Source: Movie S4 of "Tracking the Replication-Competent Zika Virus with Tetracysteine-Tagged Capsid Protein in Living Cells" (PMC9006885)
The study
The authors insert a small tetracysteine (TC) tag into the Zika virus capsid protein (between amino acids 27 and 28, Natal-RGN strain, "NR-TC27"), so that the capsid can be stained with biarsenical dyes, and test the tagged virus for imaging in living cells.

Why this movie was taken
It belongs to the single-particle tracking of virus with cells of the human brain microvascular endothelial line hCMEC/D3, a blood-brain barrier model. Purified particles were labelled twice: green, FlAsH on the tagged capsid; red, the lipophilic dye DiD on the viral envelope; overlap looks yellow. Not every particle takes up FlAsH. Cells were incubated with virus for 10 min at 4°C, then moved to a 37°C chamber for confocal imaging. The text says the cells express Lifeact-EGFP; the legend says only hCMEC/D3. The grey background looks like transmitted light (not stated). Single panel; printed clock 0:00 to 29:54, apparently min:s, 19 frames, about 100 s apart if evenly spaced. Scale bar 5 µm.

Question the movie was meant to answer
Where does a double-labelled particle go relative to the cell over time, and how do its envelope and capsid signals behave relative to each other?

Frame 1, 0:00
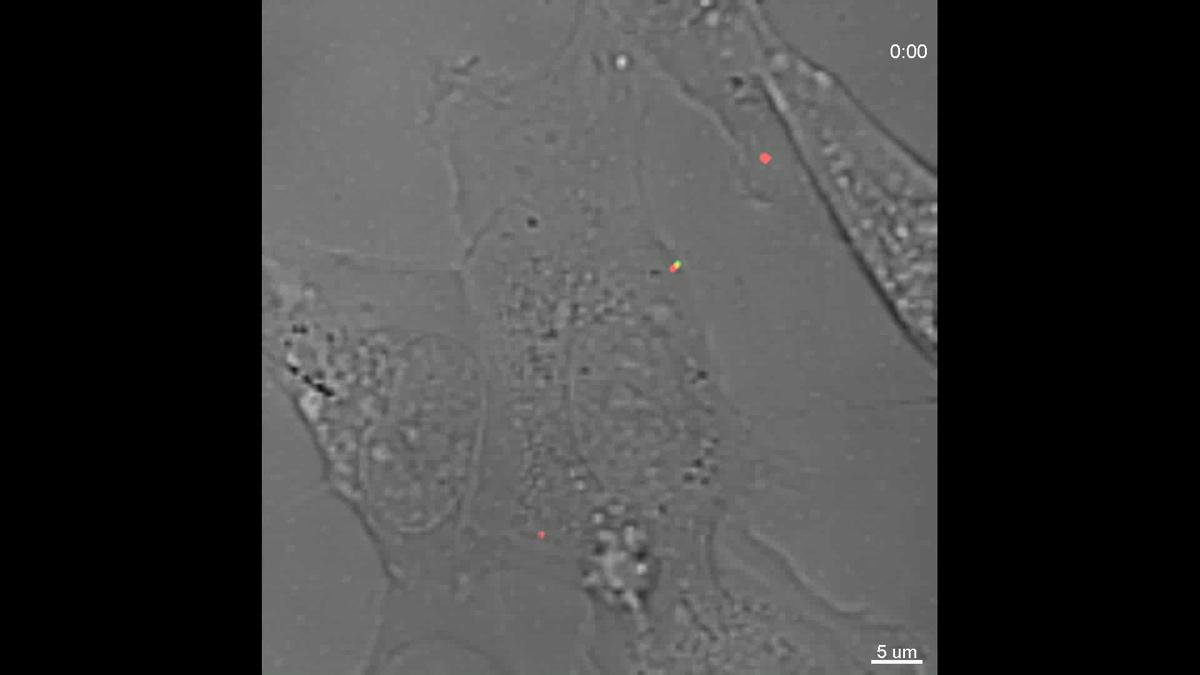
Zika virions are meeting brain endothelial cells, and this frame catches the stage around attachment. Each virion is about 50 nm wide: an RNA genome packed with capsid protein inside a lipid envelope studded with E protein. In other work, flaviviruses bind surface receptors, enter mainly by clathrin-mediated endocytosis, and fuse with the endosomal membrane when acid rearranges E, freeing the capsid and genome into the cytoplasm. The two labels can probe this route: DiD follows envelope lipid and FlAsH follows capsid, so they should travel together until fusion or breakdown separates them. Cold binding lets virus attach while holding back uptake; warming releases that block.

The cells are well spread, with intact nuclei and granular cytoplasm around them. One double-labelled particle sits at the thin margin of the central cell, to one side of its nucleus, consistent with surface binding, though one transmitted-light view cannot tell bound from just internalised. Its DiD and FlAsH signals overlap only partly, offset by roughly half a micrometre. That far exceeds one virion, so it could be a small cluster, or movement or misregistration between channels; it is not evidence of uncoating. Two other particles, one near the elongated neighbour, carry DiD alone, probably virions that took up little FlAsH, or labelled membrane debris.

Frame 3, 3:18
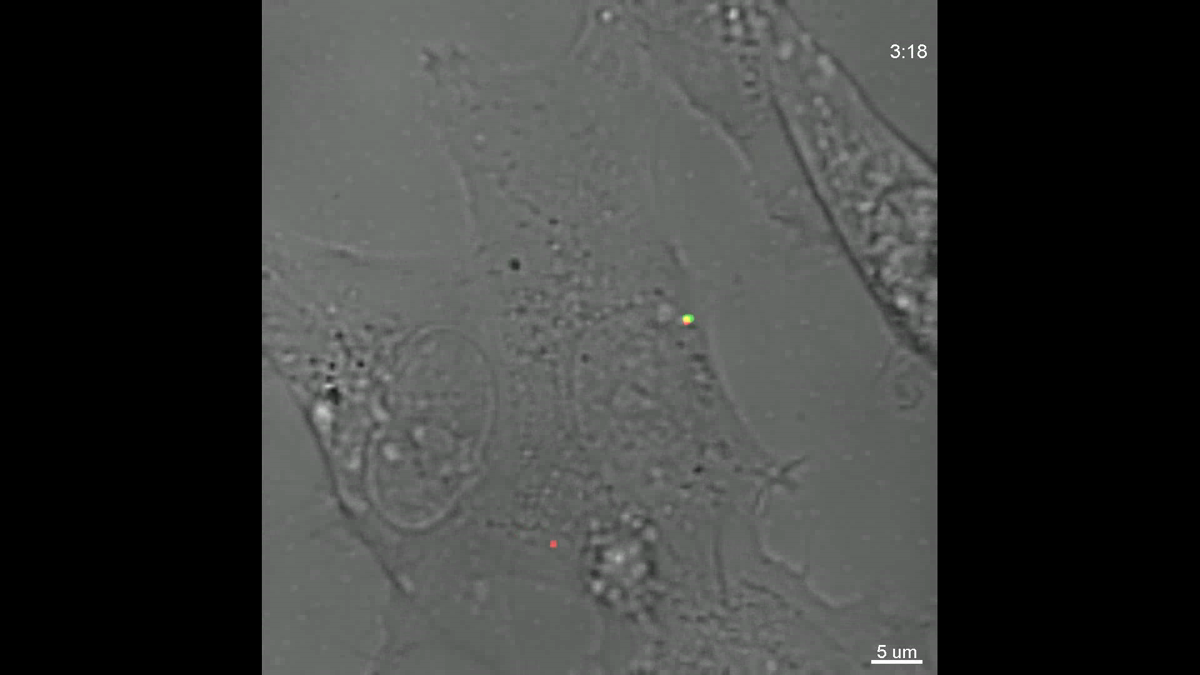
The double-labelled virus is now being carried along the central cell, with envelope and capsid still travelling together. It first shifted about 1 µm inward by 1:39, then about 6 µm along the margin in the next 100 s, ending beside the nucleus while the nucleus and nearby vesicle barely moved. Such a slow-then-fast step could be motor-driven transport of an endosome, probably along microtubules. However, diffusion on a mobile receptor could also cover that distance, so uptake is not proven.

DiD and FlAsH overlapped almost fully at 1:39 and remain largely joined, so nothing suggests fusion or capsid release. Their offset shrank to about 0.1 µm and then grew again, but FlAsH stayed on the same side of DiD. A fixed channel misregistration could therefore supply much of it, with a small cluster or motion between channels adding the rest.

The DiD-only particle near the elongated neighbour had vanished by 1:39, probably through detachment or leaving focus. The other moved 1–1.6 µm per step. Meanwhile, the central cell has formed spiky protrusions at its lower margin, so its edge is actively remodelling.

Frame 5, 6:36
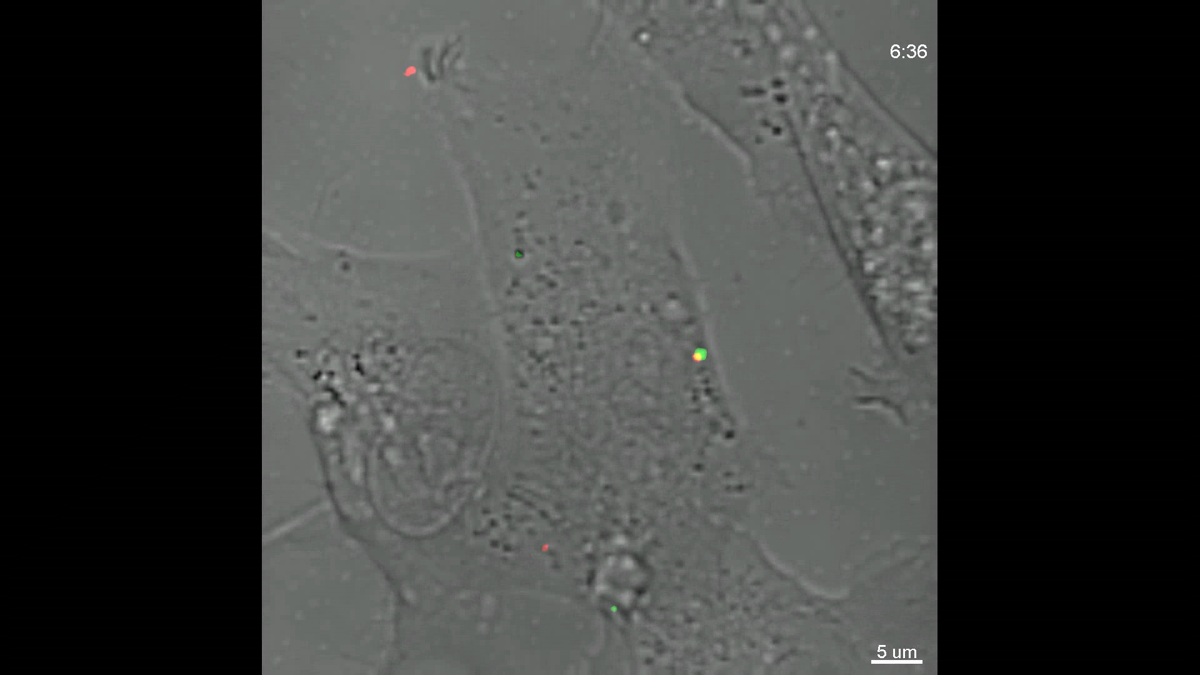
The double-labelled virus is still travelling, but more slowly and steadily: it moved about 2 µm in each 100 s step, alongside the central cell's nucleus and parallel to the margin, while the nearby vesicle shifted less than 1 µm. It was therefore not simply carried by whole-cell drift. The average, about 0.02 µm/s, is far below sustained microtubule motor speeds, so stop-and-go endosome transport or drift on an actin-coupled receptor both fit; uptake remains unproven.

Capsid and envelope still move together. Their offset, about 0.3–0.4 µm, lies across rather than along the travel and on the same side as at 0:00, making motion between channels less likely; misregistration or a small cluster would both fit. FlAsH has brightened several fold since 0:00 while DiD has not, perhaps a change of focus or dye signal, since a virion cannot gain capsid.

Two FlAsH-only spots have appeared, one on a dark granule. With no parent particle seen splitting, dye trapped on cell material is as plausible as freed capsid. A DiD-only particle, first seen off the cell at 4:57, now lies beside spiky protrusions at its upper corner, perhaps being captured. The lower-margin spikes have retracted.

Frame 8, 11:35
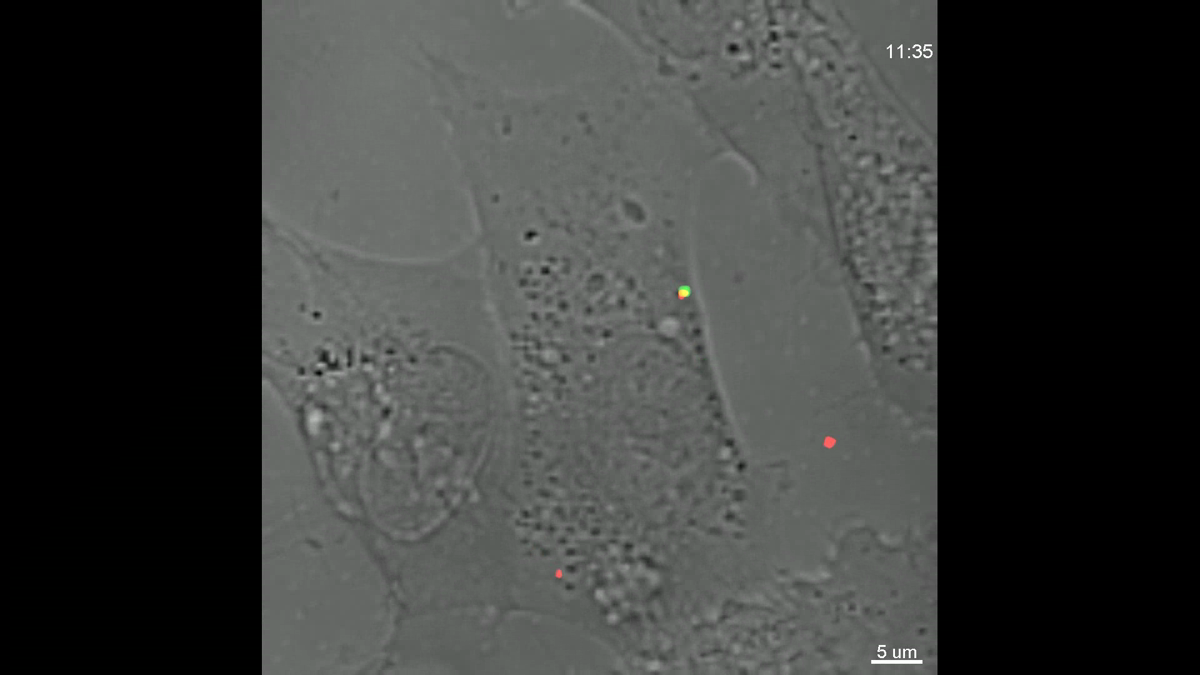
The double-labelled virus paused and then reversed, making its second long run back the way it had come, a stop-and-go pattern that makes active endosome transport more likely. It moved only about 0.7 µm up to 9:56, then about 7 µm in the next 100 s, back along the margin past the nucleus and the large vesicle, ending less than 3 µm from where it began at 0:00. The vesicle shifted just over 1 µm the opposite way, so whole-cell drift cannot explain the run. Its average of about 0.07 µm/s fits short motor runs between stops, and reversal would suit an endosome carrying both dynein and kinesin, since vesicles driven by the two alone pause and reverse [PMC10662051]. It argues against steady one-way actin flow, but surface transport or fast diffusion remains possible.

Capsid and envelope made the run together. FlAsH stayed displaced to the same side during the pause and after the reversal, which points to channel misregistration rather than motion between exposures. Nothing indicates fusion.

Both FlAsH-only spots faded by 9:56, giving no support for freed capsid. The DiD-only particle left the upper spikes by 8:16, so stable capture there looks unlikely; the spikes themselves retracted, re-formed and retracted again. Another DiD-only particle has appeared between the cells.

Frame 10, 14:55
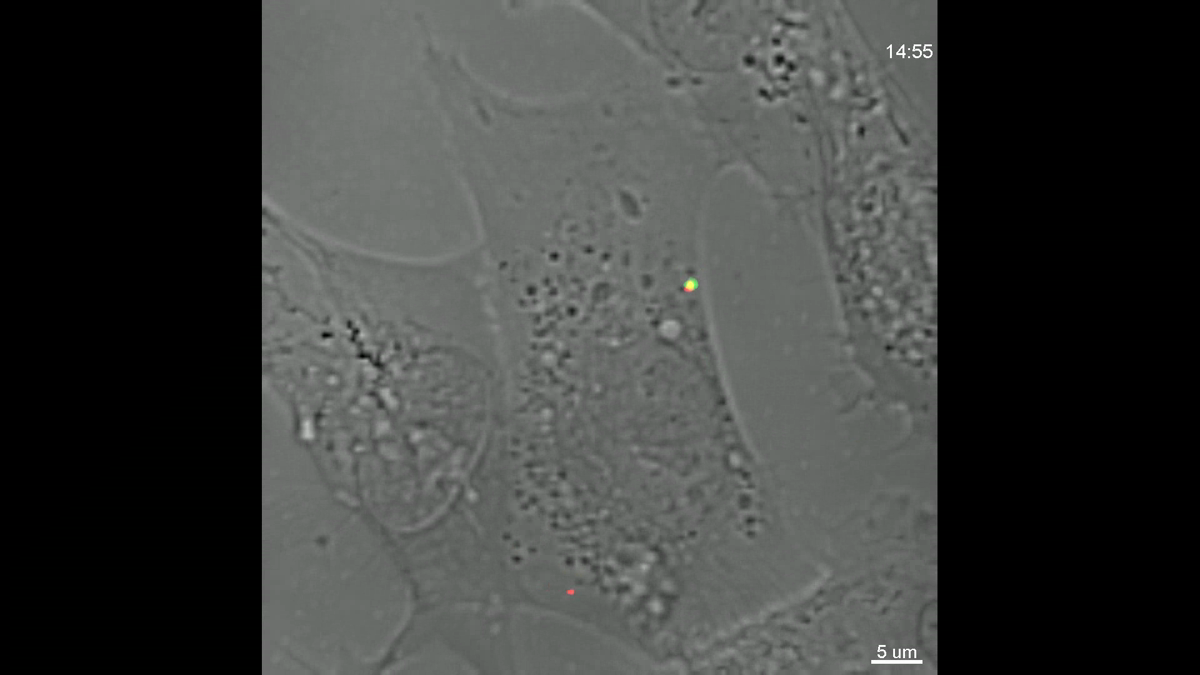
The double-labelled virus has slowed again and is now hovering just inside the central cell's margin, beyond the nucleus. It moved about 1.6 µm further from the nucleus by 13:15, then came back about 1 µm. This would suit endosome cargo between motor runs, or changing direction as opposing motors engage, but confined diffusion on a surface receptor also fits. The large vesicle beside it moved nearly 1 µm in the opposite sense at each step, so such small steps may partly reflect local cytoplasmic movement.

Envelope and capsid remain together. Their offset turned by about 30° at 13:15, widening to about 0.4 µm, and then came back, yet FlAsH never left the margin-facing side. A constant misregistration with a little variation on top is the simplest reading; a turning small cluster could add that variation. Nothing indicates capsid release.

The DiD-only particle between the cells was gone by 13:15, probably unbound or out of focus. The one near the central cell's lower granules persists, shifting 1–2 µm per step, perhaps loosely attached. Meanwhile, the elongated neighbour has put out a rounded lobe and short spikes.

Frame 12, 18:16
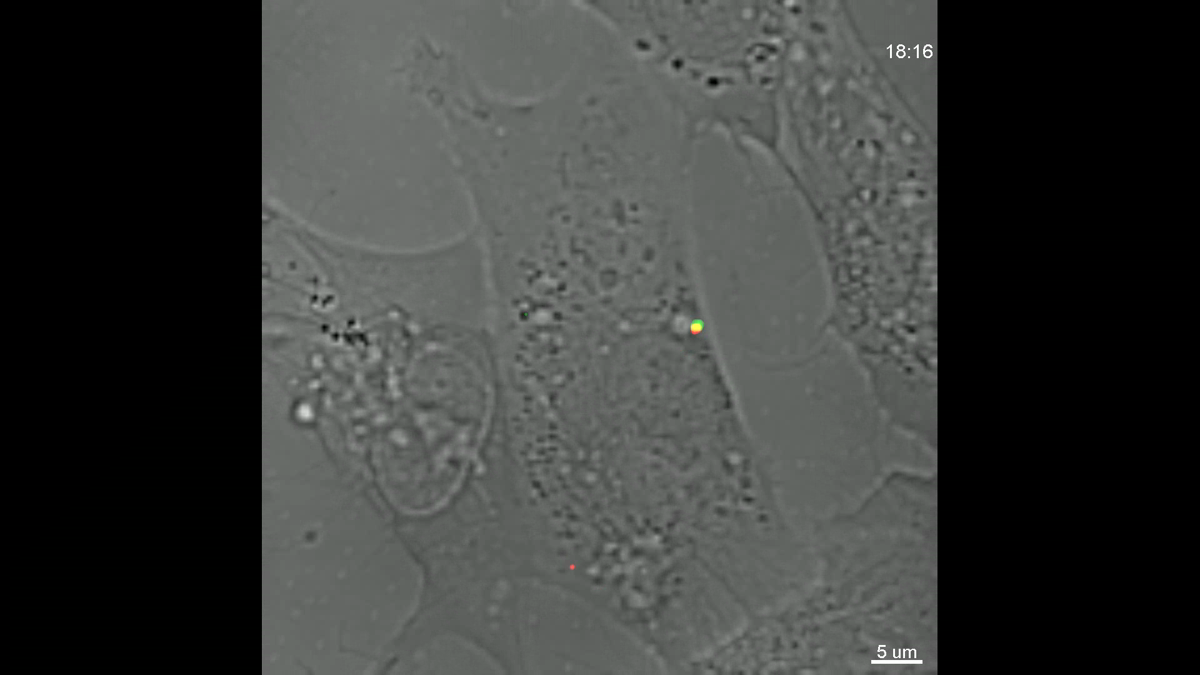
The double-labelled virus has turned back again: it ran about 6 µm along the central cell's margin toward the nucleus by 16:36, reaching the large vesicle there. In the next step it shifted about 2 µm the other way, but the nuclei, vesicle and neighbouring cells all shifted 1–2 µm in the same sense, so that small return is mostly movement of the whole view and not transport. The vesicle itself had moved less than 2 µm during the run, so local cytoplasmic movement explains little of it. Repeated long runs in both directions fit an endosome switching between dynein and kinesin; diffusion remains possible. The virus still lies beside the vesicle, but docking cannot be told from overlap in depth.

Envelope and capsid stay largely joined, with FlAsH displaced to the same side before and after the turn. Motion between exposures is therefore a poor explanation; misregistration or a cluster fits better, and release is not indicated.

A tiny FlAsH-only spot on a dark granule is probably trapped dye or autofluorescence. The DiD-only particle held still, then moved about 2 µm and dimmed. A curved edge now crosses the apparent gap beside the elongated neighbour, probably a spreading lamella.

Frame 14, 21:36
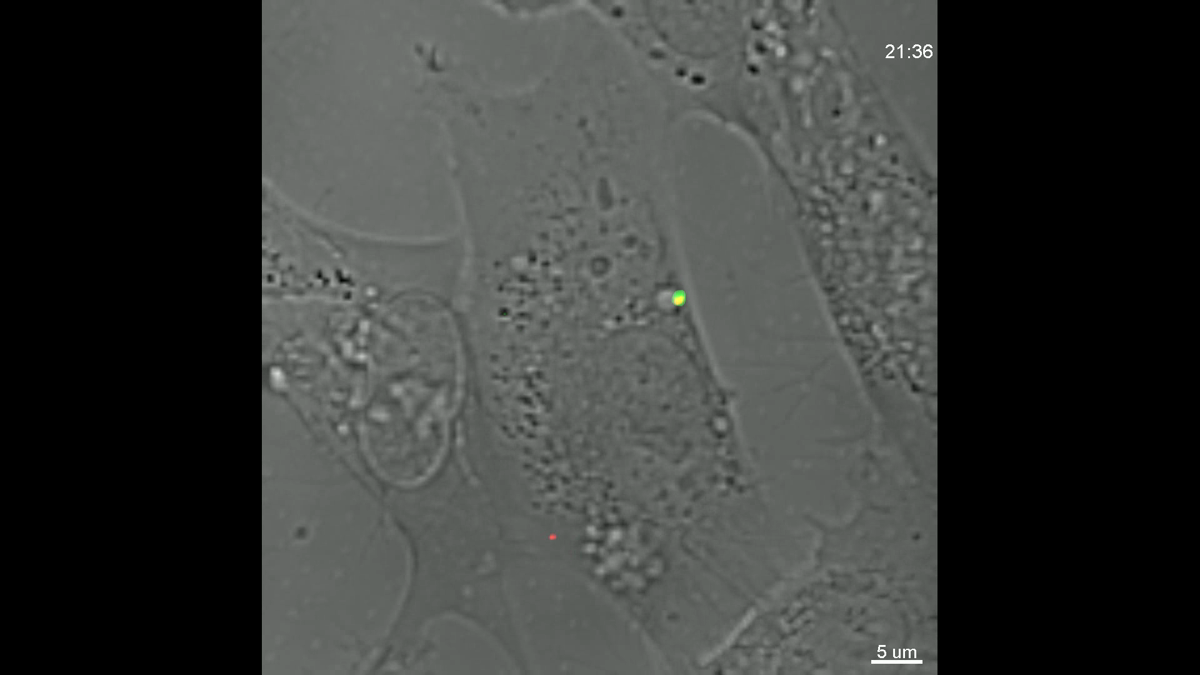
The double-labelled virus appears to have settled against the large vesicle, and by 19:56 the two had moved the same way. The vesicle moved about 3 µm away from the nucleus and the virus about 4.5 µm, though two other vesicles in the cell barely shifted and the nucleus moved less than 1 µm. The virus then swung about 1 µm back to the vesicle's margin-facing side while the vesicle held still. Their centres stayed about 1.3–1.6 µm apart throughout, roughly what contact would give. That makes docking more likely than it seemed earlier, perhaps an endosome tethered to a larger endosome or lysosome, but separation in depth remains possible.

Capsid and envelope remain together. The exposed DiD edge has gone, leaving FlAsH projecting alone on one side; better overlap or DiD dimming could explain this, and it does not show fusion.

The DiD-only particle moved 1.5–2 µm per step, much as the neighbouring cell did, so it is probably attached. The curved edge in the gap has vanished, replaced by fine straight lines, so any lamella there was short-lived or has spread beyond the gap.

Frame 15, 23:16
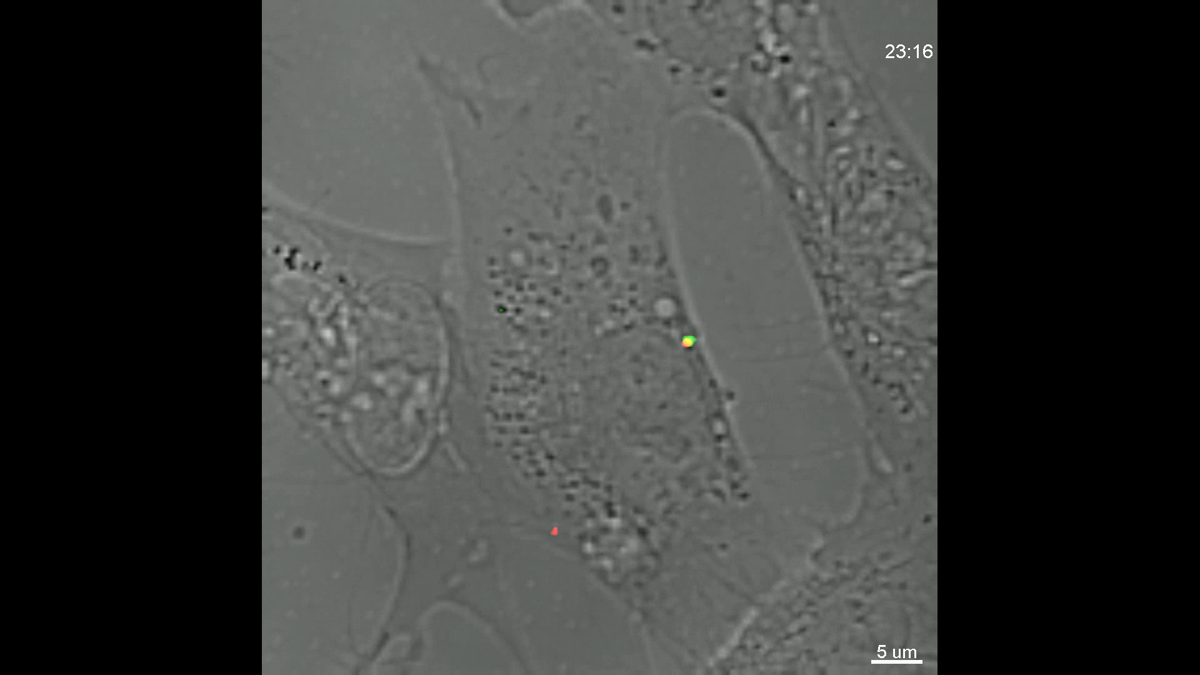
The double-labelled virus has left the large vesicle and resumed travel along the central cell's margin, now beside the nucleus. It moved about 4 µm while the vesicle shifted less than 1 µm the same way, leaving their centres about 4 µm apart. The contact I favoured at 21:36 was therefore at most brief, perhaps a transient endosome tether, and may have been mere overlap in depth. Returning along the same marginal route fits bidirectional motor transport on microtubules, although movement on the cell surface remains possible.

Envelope and capsid left together. A DiD edge shows again opposite the projecting FlAsH, so its absence earlier was not permanent envelope-dye loss; fusion is still unsupported.

The tiny FlAsH spot has stayed with its dark granule, again suggesting trapped dye or autofluorescence. The DiD-only particle moved only about 0.6 µm while the nucleus of the neighbour across from the virus shifted about 2 µm, weakening my case for attachment to that neighbour.

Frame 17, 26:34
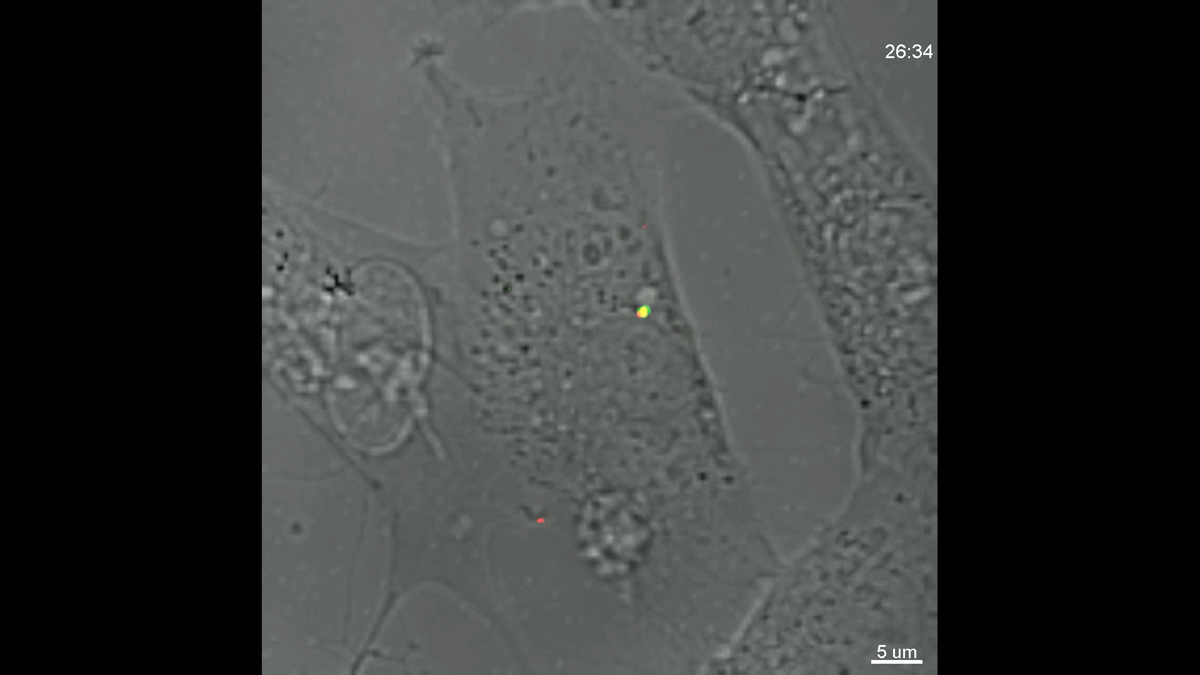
The double-labelled virus has left the central cell's margin, and now sits beside the large vesicle at the edge of the nucleus. It moved about 4 µm inward by 24:55, to about 4 µm from the margin, while the vesicle shifted less than 0.5 µm. It then moved only about 1 µm, much as the nucleus did, so within the cell it has stopped; the vesicle moved about 2 µm the same way. Their centres were 1.5–1.8 µm apart, not far from the spacing at 21:36, so I dismissed their contact too readily: repeated encounters now look plausible. An inward run that stops near the nucleus would suit dynein hauling an endosome, but the virus could still lie above or below the vesicle, or on the cell surface.

Capsid and envelope travelled together, with FlAsH still displaced to the same side although travel changed direction. This again favours misregistration or a stably oriented cluster, with no sign of fusion.

The DiD-only particle crept about 1 µm per step, perhaps still attached. Two faint DiD-only specks flickered up at 24:55, one in the central cell and one at the elongated neighbour's edge; only the first is barely visible now. The central cell's upper corner has re-formed its spikes, so its edge keeps remodelling.

